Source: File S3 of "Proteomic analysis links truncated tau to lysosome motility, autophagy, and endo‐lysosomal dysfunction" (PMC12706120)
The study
The authors compare differentiated human SH-SY5Y neuroblastoma cells that are unmodified (control), or stably express Tau35 (an N-terminally truncated human tau fragment) or full-length human tau, and examine endocytosis, autophagy and lysosomes. They also study Tau35 mice.

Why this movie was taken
It is a representative example of the lysosome-tracking recordings. Live cells at day 14 of differentiation were stained with LysoTracker Deep Red (100 nM, 1 h), which labels acidic organelles, mainly lysosomes, and filmed on a Vt-iSIM super-resolution microscope (100x objective, 37°C). There is a single panel, with fluorescence in grey; the small coloured dots and lines are probably the tracking software's spots and tracks. Which cell line is shown is not stated. Scale bar 6.5 µm. No clock is printed; the methods give 100 frames per 10 s session but also 100 frames per second, and this file has 303 frames, so the timing is uncertain.

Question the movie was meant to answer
How do LysoTracker-labelled organelles behave in these cells over time, and how much, if at all, does each one move?

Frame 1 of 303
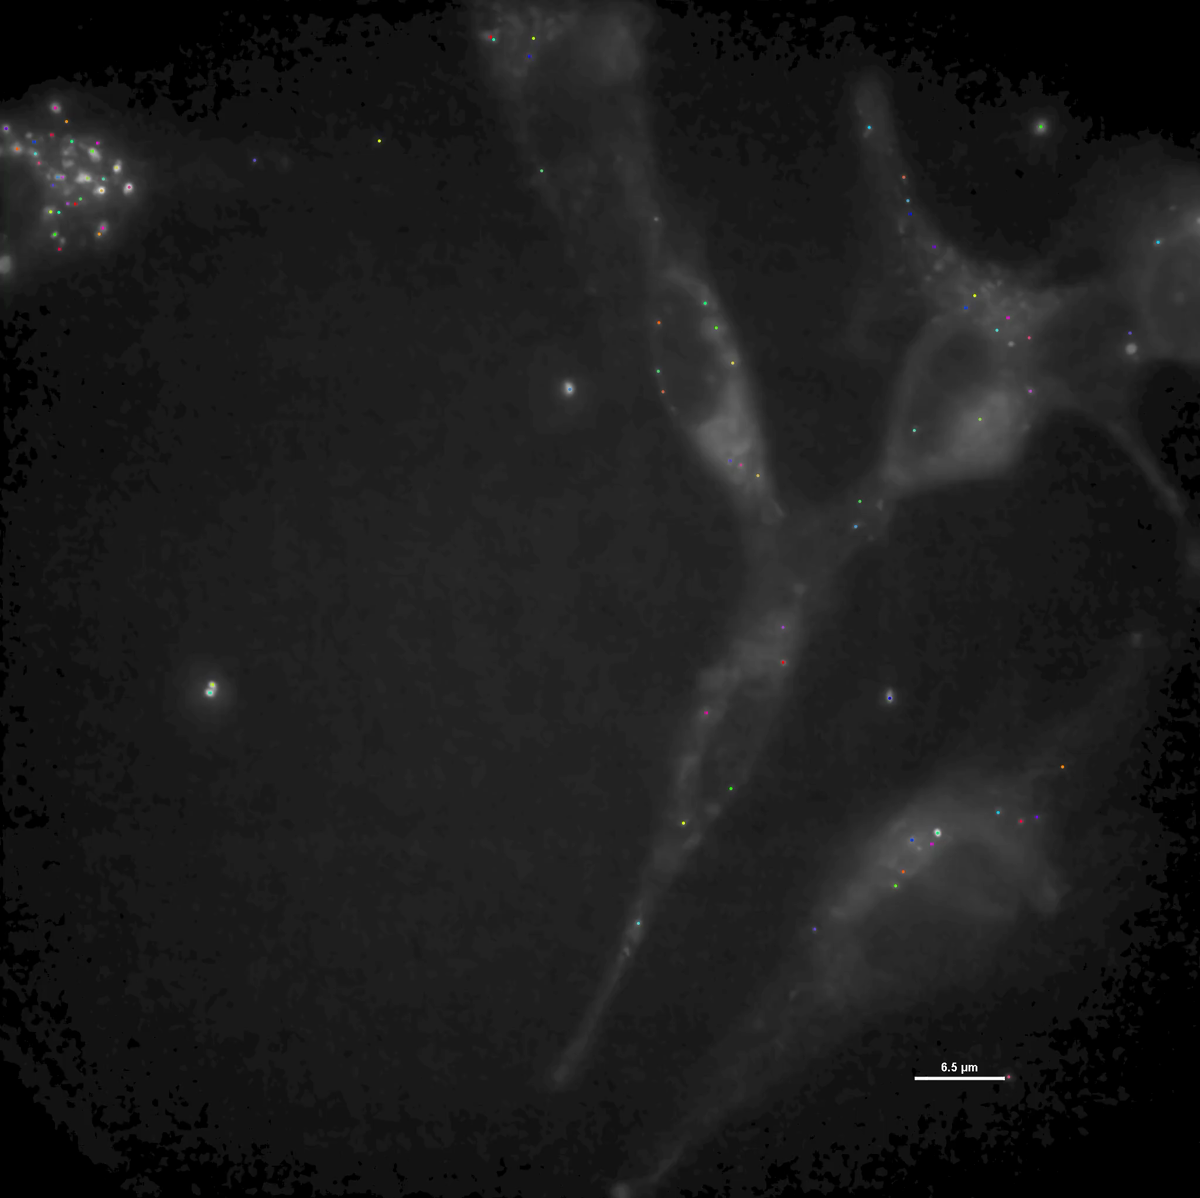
These differentiated SH-SY5Y cells keep their degradative machinery in acidic lysosomes and late endosomes. The V-ATPase pumps protons into these organelles, and LysoTracker, a weak base, becomes protonated and trapped there, so a bright punctum reports acidity rather than proven hydrolase activity. In neurons generally, dynein carries lysosomes along microtubules toward the soma and kinesins carry them outward, with pauses, tethering and confined jiggling in between. Tau binds those same microtubules, which is why a tau fragment might alter this traffic; the recording tests how far each organelle moves, though the line shown here is unknown.

At the start, the cells have slender processes, and their somata exclude dye from rounded areas that are probably nuclei. Acidic organelles are unevenly distributed: one cell at the edge of the field packs dozens of bright puncta around its probable nucleus, while the others hold fewer, dimmer ones beside the nucleus and sparsely along processes, over a diffuse cytoplasmic haze that probably includes out-of-focus and untrapped dye. The bright pair in the close-up lies outside any visible cell, so it may be extracellular material and could serve as a stationary reference. Tracker marks alone do not prove a lysosome, since one sits on the scale bar. Motility cannot yet be judged.

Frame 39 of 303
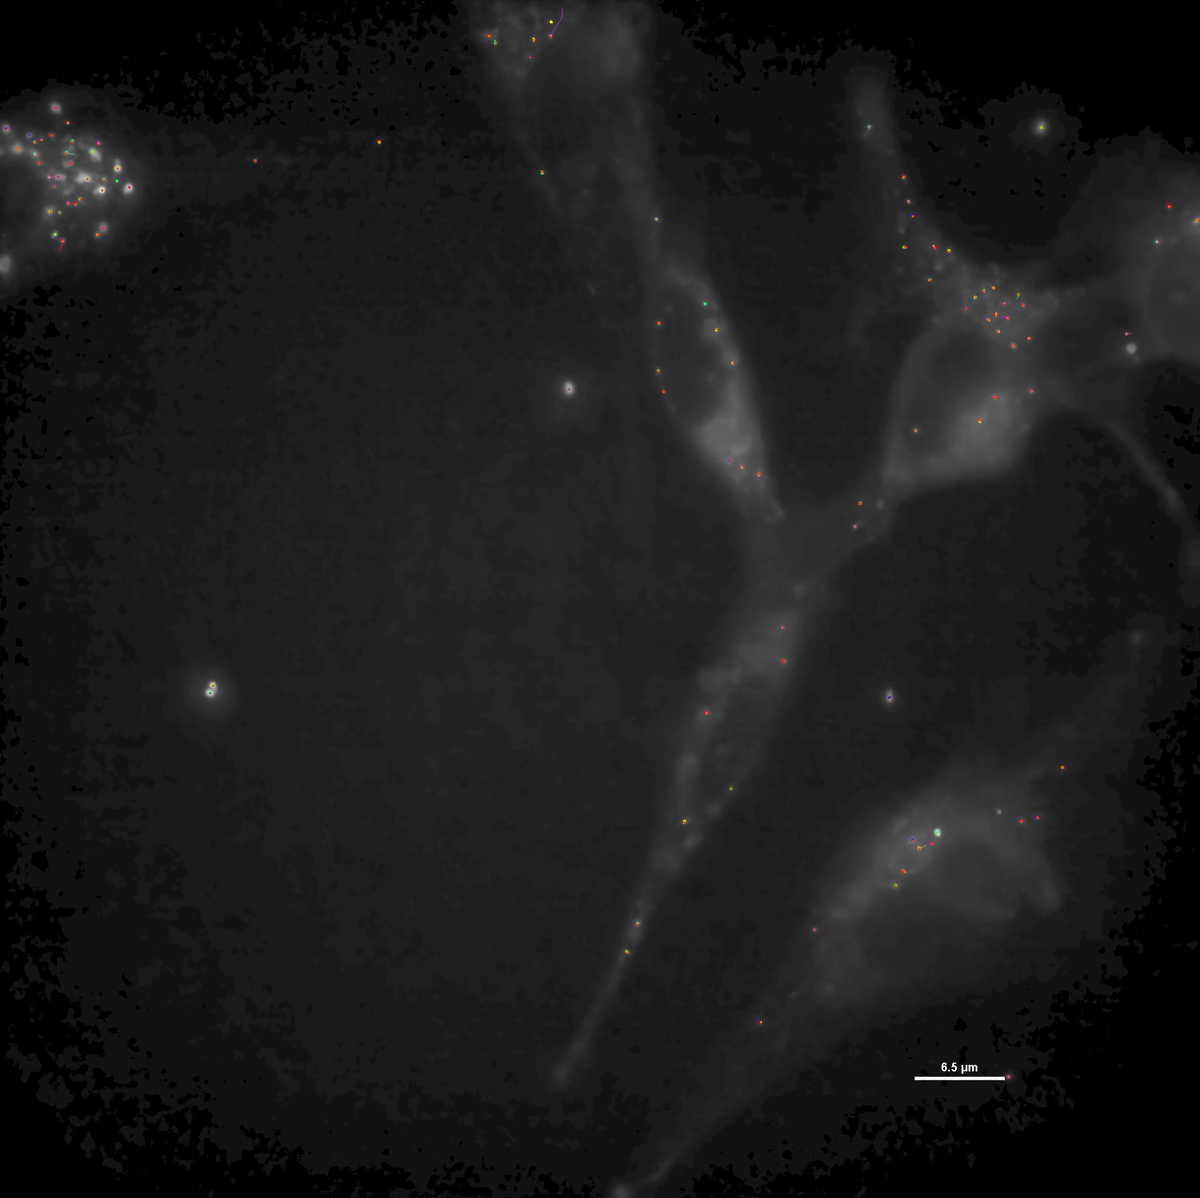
Acidic organelles are held in place over this interval, and no convincing run is visible. In the crowded perinuclear cluster at the field edge, and along the slender processes, puncta keep nearly the same positions. The extracellular pair also stays fixed, so stage drift is not hiding or creating movement. These organelles are probably paused, confined by crowded cytoplasm or tethered; in U-2 OS cells, contacts with the endoplasmic reticulum restrict endolysosome motility and help keep them near the nucleus (PMC8316374).

The longest tracks are not evidence of transport. In the cell cut off by the top edge, a track of about 2 µm gains most of its length in one frame, a jump of about 1.6 µm onto a punctum that was there from the start. Beside the probable nucleus of the lower cell, a track of about 0.6 µm jumps in one frame onto another resident punctum, and one in the edge cell does the same. A 1.6 µm jump would need about 16 µm/s at 10 frames per second, and more at 100, far beyond motor speeds, so neighbouring organelles have been joined into one track.

The extra marks over the upper-right cell's perinuclear cluster probably reflect detection of dim organelles already there, not new lysosomes.

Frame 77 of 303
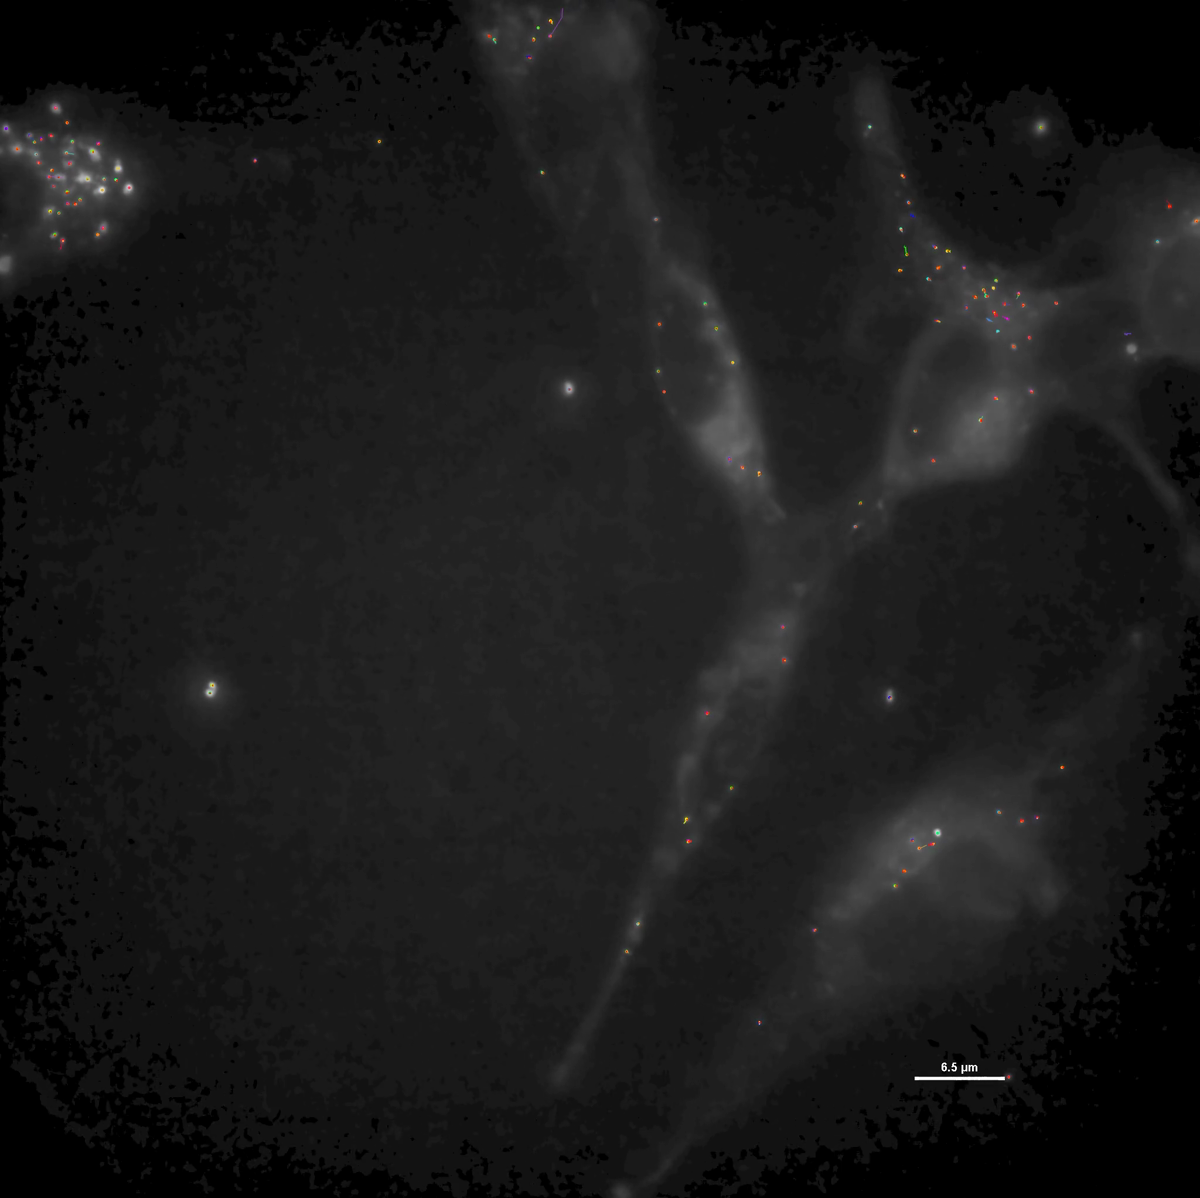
Acidic organelles remain mostly confined, but one in the upper-right cell now makes a small, real displacement. At the base of its process, a dim organelle moves about 0.7 µm roughly along the process axis toward the soma, advancing in many small steps rather than one jump. That averages about 0.2 µm/s at 10 frames per second or 2 µm/s at 100, so slow or interrupted motor pulling is plausible, as is movement on a tether or a shifting microtubule. Several marks in the adjoining perinuclear cluster have tails of about half a micrometre or less; there, crowding invites linking errors, so the tails alone do not prove transport.

The two longer tracks made by joining neighbours, in the top cell and beside the lower cell's probable nucleus, have not lengthened, and the organelles at their ends stay where they were.

The bright cluster in the edge cell keeps its arrangement and nearly all its brightness, so these organelles show no obvious loss of acidity. The extracellular pair also stays fixed, which argues against drift as the source of the new displacement.

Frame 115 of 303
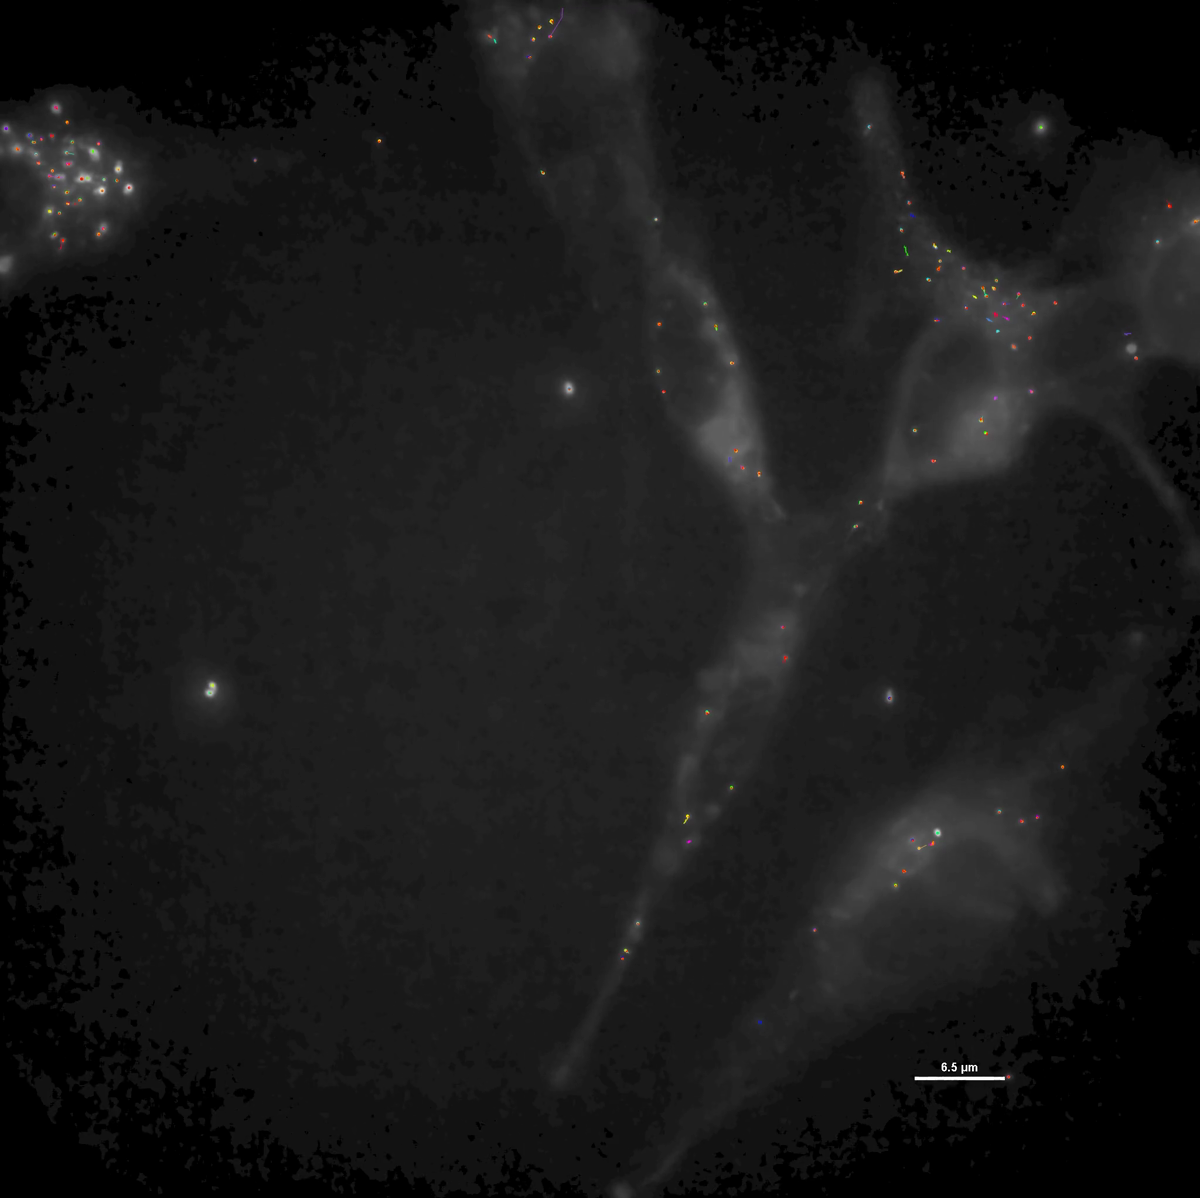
Acidic organelles stay largely confined, and no long-range run appears. The organelle that moved toward the soma at the base of the upper-right cell's process slows and stops: its mark drops out, but a dim punctum remains just beyond the end of the track. Nearby, another organelle at the edge of the same cluster shifts a few tenths of a micrometre outward, away from the cluster, and further up the process a third creeps a similar distance away from the soma. Neighbouring organelles moving in opposite directions fit brief, independent motor engagement or tethered jiggling better than cytoplasm flowing past in one direction.

In the slender lower process, one organelle has crept about half a micrometre toward the soma in steps too small to be linking errors.

A dropped mark over a punctum that is still visible means that track lifetimes may understate how long an organelle pauses, and track counts need not equal organelle number.

The edge cell's bright cluster keeps its arrangement, with no obvious redistribution toward its processes.

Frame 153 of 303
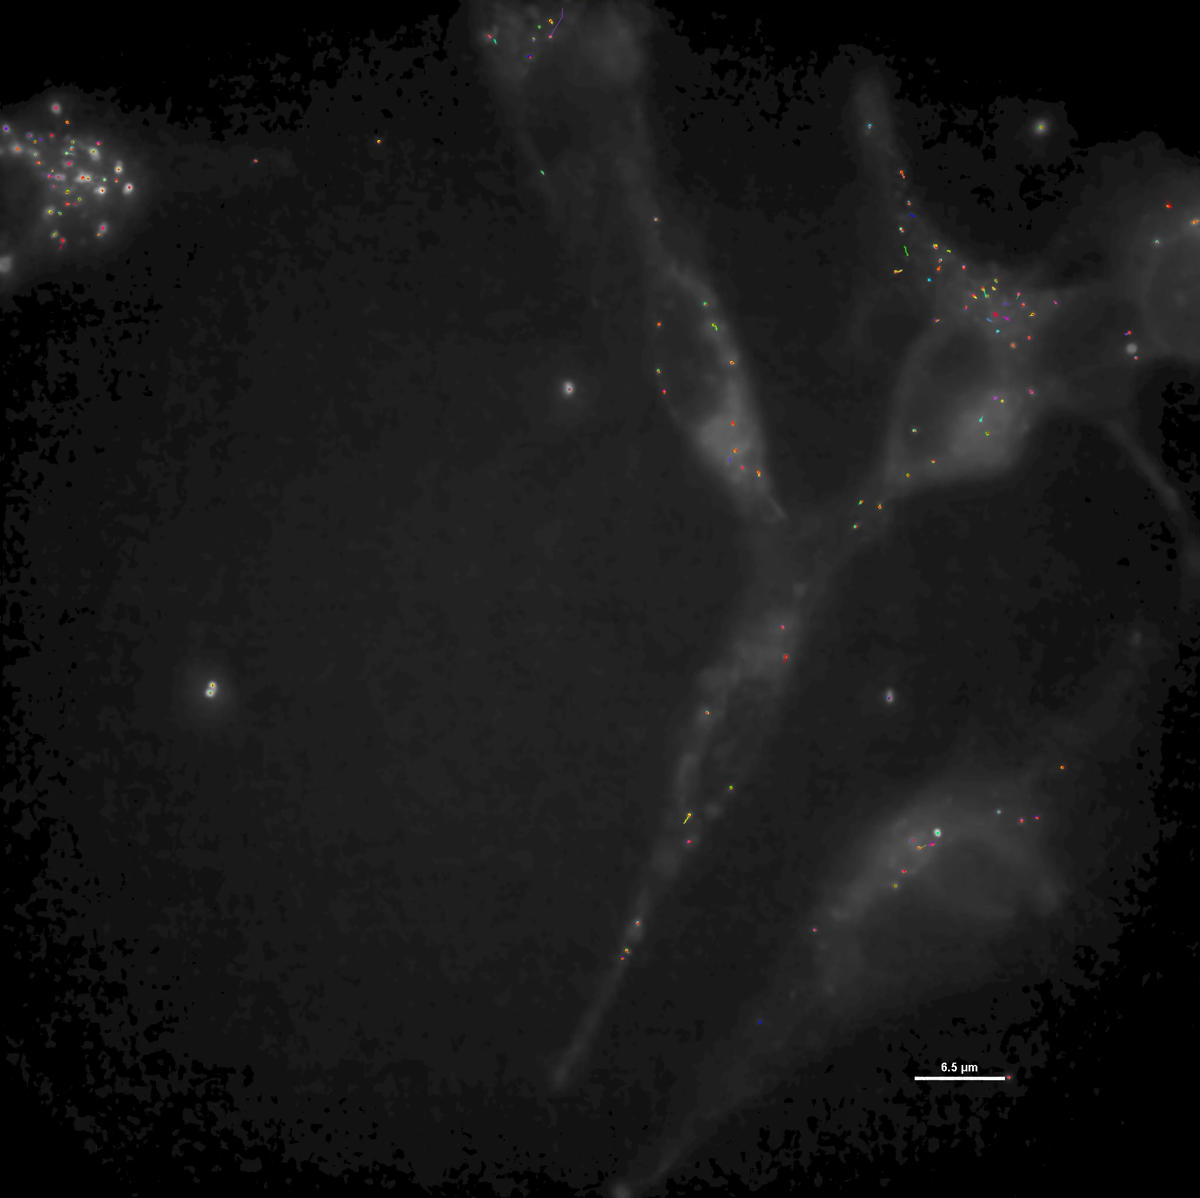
Acidic organelles still hold their positions halfway through the recording, and no sustained transport has started. The edge cell's perinuclear cluster keeps its pattern, and the organelle that stopped at the base of the upper-right cell's process stays put.

The clearest continuing change is at the base of the slender lower process, where one organelle has now crept about 0.7 µm from its starting place, obliquely toward its cell's probable nucleus. Its steady small steps could come from weak or interrupted motor pulling, or from a tether or microtubule that is itself shifting. New marks where the upper-right cell's soma narrows toward the lower process are probably dim organelles crossing the detection threshold, since no track shows them arriving.

How strongly this argues for tethering depends on the timing. Staying put for about 15 s (10 frames per second) would suggest real restraint, since recordings of 10–20 s at that rate are long enough to pick out directed endolysosomes in other cells (PMC8316374), whereas about 1.5 s (100 per second) could be an ordinary pause or slow diffusion in crowded cytoplasm.

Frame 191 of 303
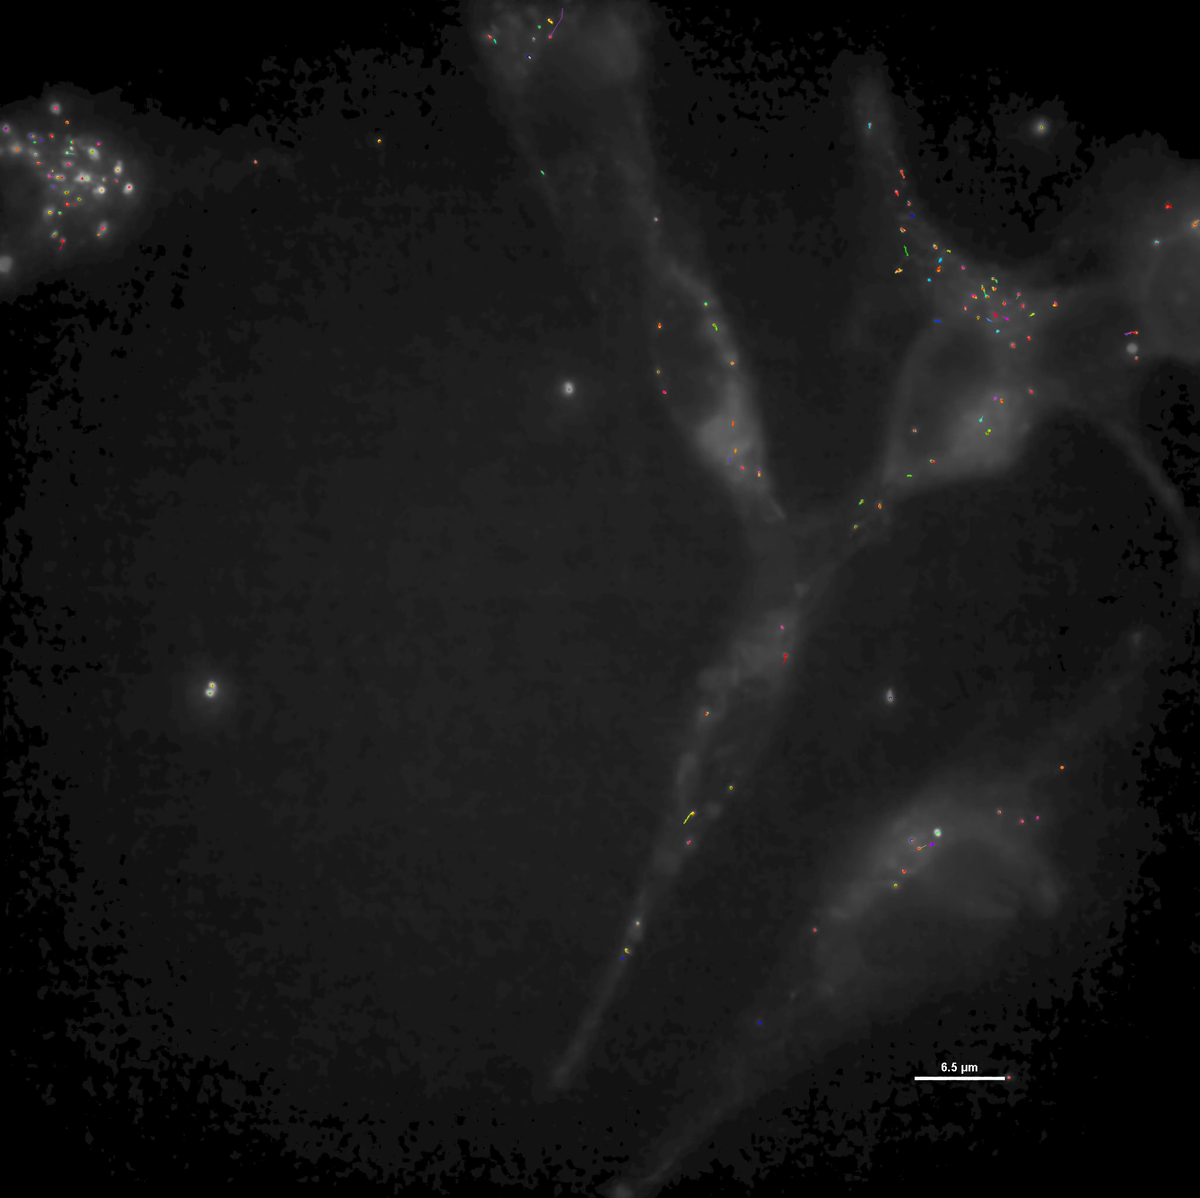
Acidic organelles remain confined, and the few displacements are again about a micrometre or less. At the base of the slender lower process, the creeping organelle reaches about 0.9 µm from its start and its path curves at the end. This is too slow for an uninterrupted motor run, which would have carried it several micrometres at usual neuronal speeds if filming was at 10 frames per second; weak or stop-start pulling, or a shifting tether, fits better.

On the outer margin at the base of the upper-right cell's process, the organelle that had shifted outward now turns back toward the cluster. Such a reversal is expected if opposing motors take turns or a tether pulls it back.

Near the right edge, a dim organelle beside a bright, stationary punctum lengthens an earlier short sideways path to roughly 0.8 µm. It does so in small steps, which argues against a linking error.

The edge cell's bright perinuclear puncta largely keep their arrangement even where marks over them have dropped out, so a lost mark here does not mean that a lysosome has left or lost its acidity. One organelle on the cluster's margin has just begun to shift, by about 0.2 µm.

